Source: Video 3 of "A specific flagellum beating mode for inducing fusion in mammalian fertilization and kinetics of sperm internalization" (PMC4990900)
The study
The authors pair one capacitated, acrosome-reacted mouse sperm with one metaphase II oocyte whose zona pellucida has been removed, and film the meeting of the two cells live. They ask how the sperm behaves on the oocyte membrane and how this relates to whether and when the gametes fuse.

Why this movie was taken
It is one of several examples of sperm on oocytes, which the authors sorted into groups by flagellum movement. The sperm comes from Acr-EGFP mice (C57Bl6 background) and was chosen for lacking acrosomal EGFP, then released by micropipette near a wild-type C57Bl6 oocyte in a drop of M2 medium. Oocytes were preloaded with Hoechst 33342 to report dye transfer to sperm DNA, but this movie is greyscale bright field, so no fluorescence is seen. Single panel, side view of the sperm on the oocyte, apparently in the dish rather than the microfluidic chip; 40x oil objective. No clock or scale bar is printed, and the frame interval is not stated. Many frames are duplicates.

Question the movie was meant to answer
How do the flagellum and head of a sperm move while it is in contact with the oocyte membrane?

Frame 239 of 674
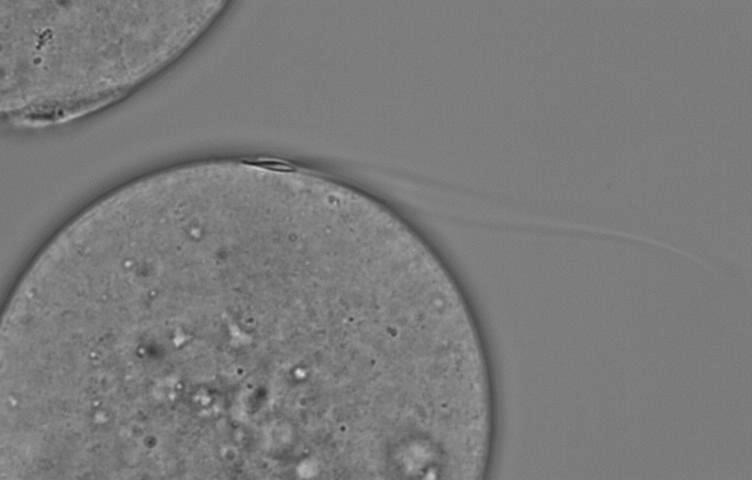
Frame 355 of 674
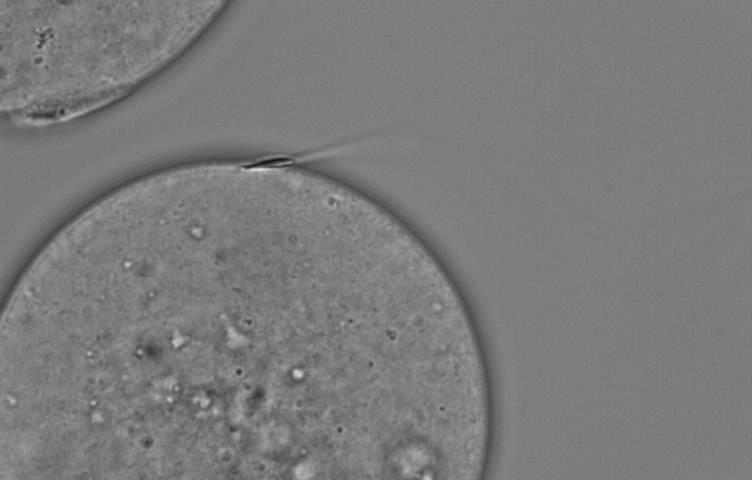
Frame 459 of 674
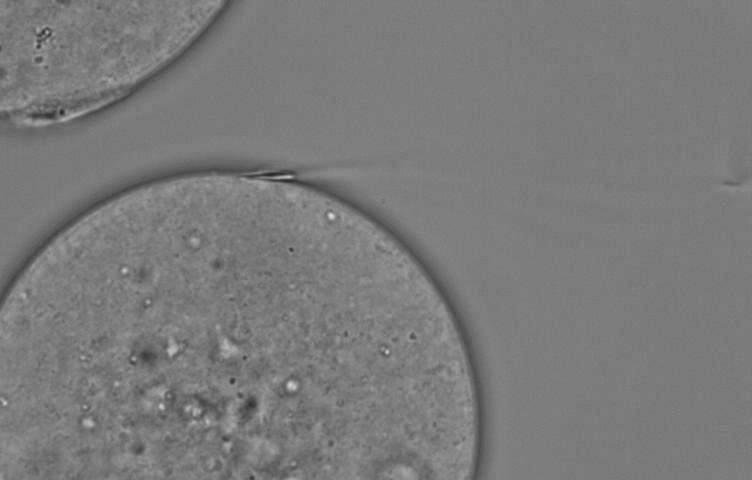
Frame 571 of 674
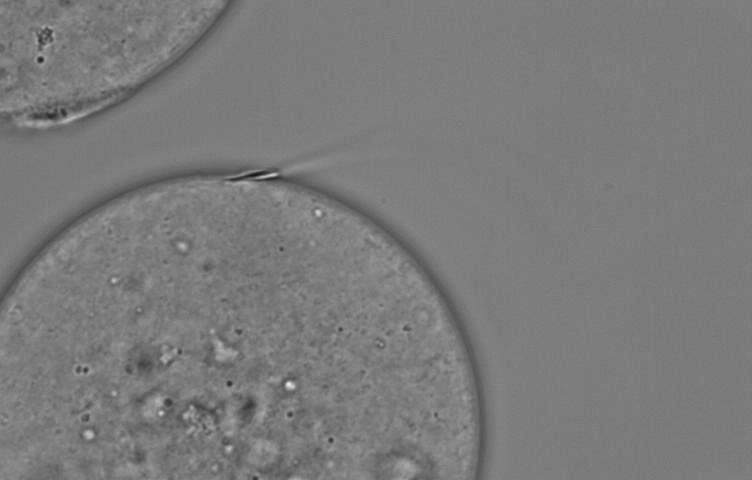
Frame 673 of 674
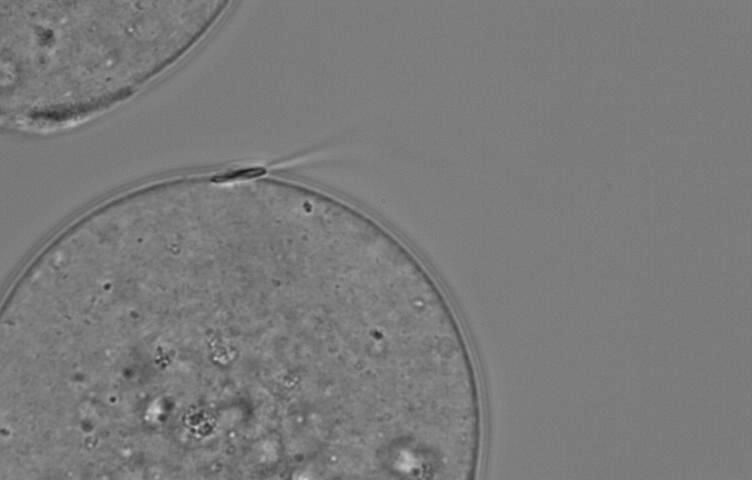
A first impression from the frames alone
The first held bend leaves the egg displaced and apparently at a different depth or tilt, as if it lost a foothold. Seen: the kymograph of the egg's rim near the head stays level with small teeth until about frame 435. It then steps away from the sperm side and never returns to its earlier level. An inclusion just behind the head used to alternate with the beat, dark with the tail up (frame 423) and bright with the tail low (385). From frame 442 to 571 it stays bright even when the tail is lifted (461, 571). The bright zone under the front of the head also fades from the kymograph in this interval. The neighbour keeps its position and focus across the step, so refocusing or stage drift is unlikely. Inference: the push may have broken or shifted the egg's contact with the dish, leaving it tilted or lower and freer to move. Alternatively, a flow or passive slip moved the egg and the beat changed as a result.

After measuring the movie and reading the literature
A long tail push shoves the egg aside
In one movie, when an attached sperm kept its tail bent for roughly two beats instead of swinging straight back, the whole egg moved and turned about four times as far as in a normal beat, then came back only part of the way.

What is missing comes first: the contact between egg and dish is never imaged, tail force was not measured, and no other movie contains a usable held bend (0 of 4 opened). The event is seen once, in one egg.

The egg does step. Its granules move 18 px and turn 4.7 degrees from frame 433, against 4-5 px in ordinary beats. The neighbour moves about one pixel and holds focus until a refocus near 571 changes both eggs. Stage drift and refocusing therefore cannot explain it.

The likeliest cause, inferred, is a prolonged push. The tail stays low for about 20 frames, nearly two beats, and the egg travels at ordinary beat speed (1.28 against 1.25 px/frame), then partly returns when the tail lifts. Rotation mostly reverses; a displacement of about 9 px remains. The beat had already faltered around 401-433, while the egg first leaves its earlier range at 441, so egg movement causing the altered beat is unlikely, though not excluded within that beat.

Several measurements point the other way. Of 8 long cycles, 5 moved the egg clearly further than an ordinary beat, while 3 did not (two were raised-tail holds). Before 432, excursion tracks cycle length only weakly (r=0.47; 0.83 later). Only the first low hold left a large offset (8.9 px; the other seven 0.3-2.8). Later holds were faster (1.84 and 2.36 px/frame), net shift per cycle about doubled, and vertical drift rose from 1.8 to 6.8 px per 100 frames. A slipped or loosened egg would fit these. Normal-length beats were only slightly larger afterwards, with two per set.

The depth claim is weaker. Left-side granules kept flipping with the tail, and a bright near-head spot was just as constant earlier at frames 45-150. Contrast changes in the hold resemble those of ordinary beats (r=0.79, 117 spots), but share a baseline, and the two refocus references disagree (r=0.40). Tilt against sinking is unsettled.

The source reports brief beating reductions and erratic oocyte movement, and built an egg-cup to stop it; Figures 1, 2, 3 and 6 and Supplement S1 do not show this step. PMC5335560 describes sperm-driven egg rotation and the change from pinned spinning to sliding. What remains new is one measured, single-sperm step.

Verdict: real event; a push by the tail is likely, a lost foothold possible, neither mechanism tested. Low interest.

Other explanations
1. Slip, tilt or weakened contact with the dish (first reader). For: unequal offset (8.9 px once; 0.3-2.8 px in 7 other long cycles), faster later holds, larger net shift and y drift. Against: partial recoil, unchanged speed in the first hold, normal-length beats only slightly larger afterwards (5.5 px, n=2; 6.1 px, n=2; before 5.0 px, n=5; too few). Contact never seen. About 35%.
2. Flow or passive slip moved the egg first and changed the beat. Against: irregular beats start about 393-401, egg leaves its range at 441, neighbour still. At 437-445 itself the order cannot be resolved. About 8%.
3. Stage drift or refocus: excluded for 437-565 by the neighbour, true at 571-590. Under 3%.
4. Earlier slow drift: contributes to the leftward shift but cannot give 18 px in about 20 frames. Under 5% as the whole cause.

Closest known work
Nearest: PMC5335560 (opened, passages only). Bound sperm rotate eggs in a dish; friction pins eggs into spinning, and eggs that float up slide instead. Same: sperm move the whole egg, contact matters. Differs: many sperm on zona-bearing mouse eggs, continuous rotation, no single held bend. It cites earlier zona-free hamster egg rotation.
PMC4990900 (opened, source): erratic egg movement and brief beating reductions, unmeasured.
PMC12894720 (opened, passages): flagellum-driven push-up head movements inside zona-intact eggs; no egg step in the passages read.
PMC11560130 (opened, passages): lasting sperm standstill around fusion, not a transient hold.
Left as new: only the measured, single-sperm link of one held bend with one egg step and its partial recoil.

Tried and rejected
Phase correlation failed on a library argument. Circle fits to the rim were unstable, not used. A single egg template lost correlation in the hold (0.41), replaced by chained patches. The automatic near-head spot, (323,231), lies about 15 px from the inclusion marked by eye at (326,216) and may be another spot; its bright-after-437 trace agrees with the frames seen, but it is weak support. Defocus could not be turned into micrometres. Video 1 tracking unusable. Frame rate is unstated; matching a roughly 12-frame beat to the paper's 1.8 beats/s gives about 21 frames/s (inference). Cycles after 561 overlap refocusing. My first filing said the tail stayed low for three beat periods; three is the peak-to-peak cycle, the low bend itself is nearer two. It also left out the faster later holds and larger later drift.

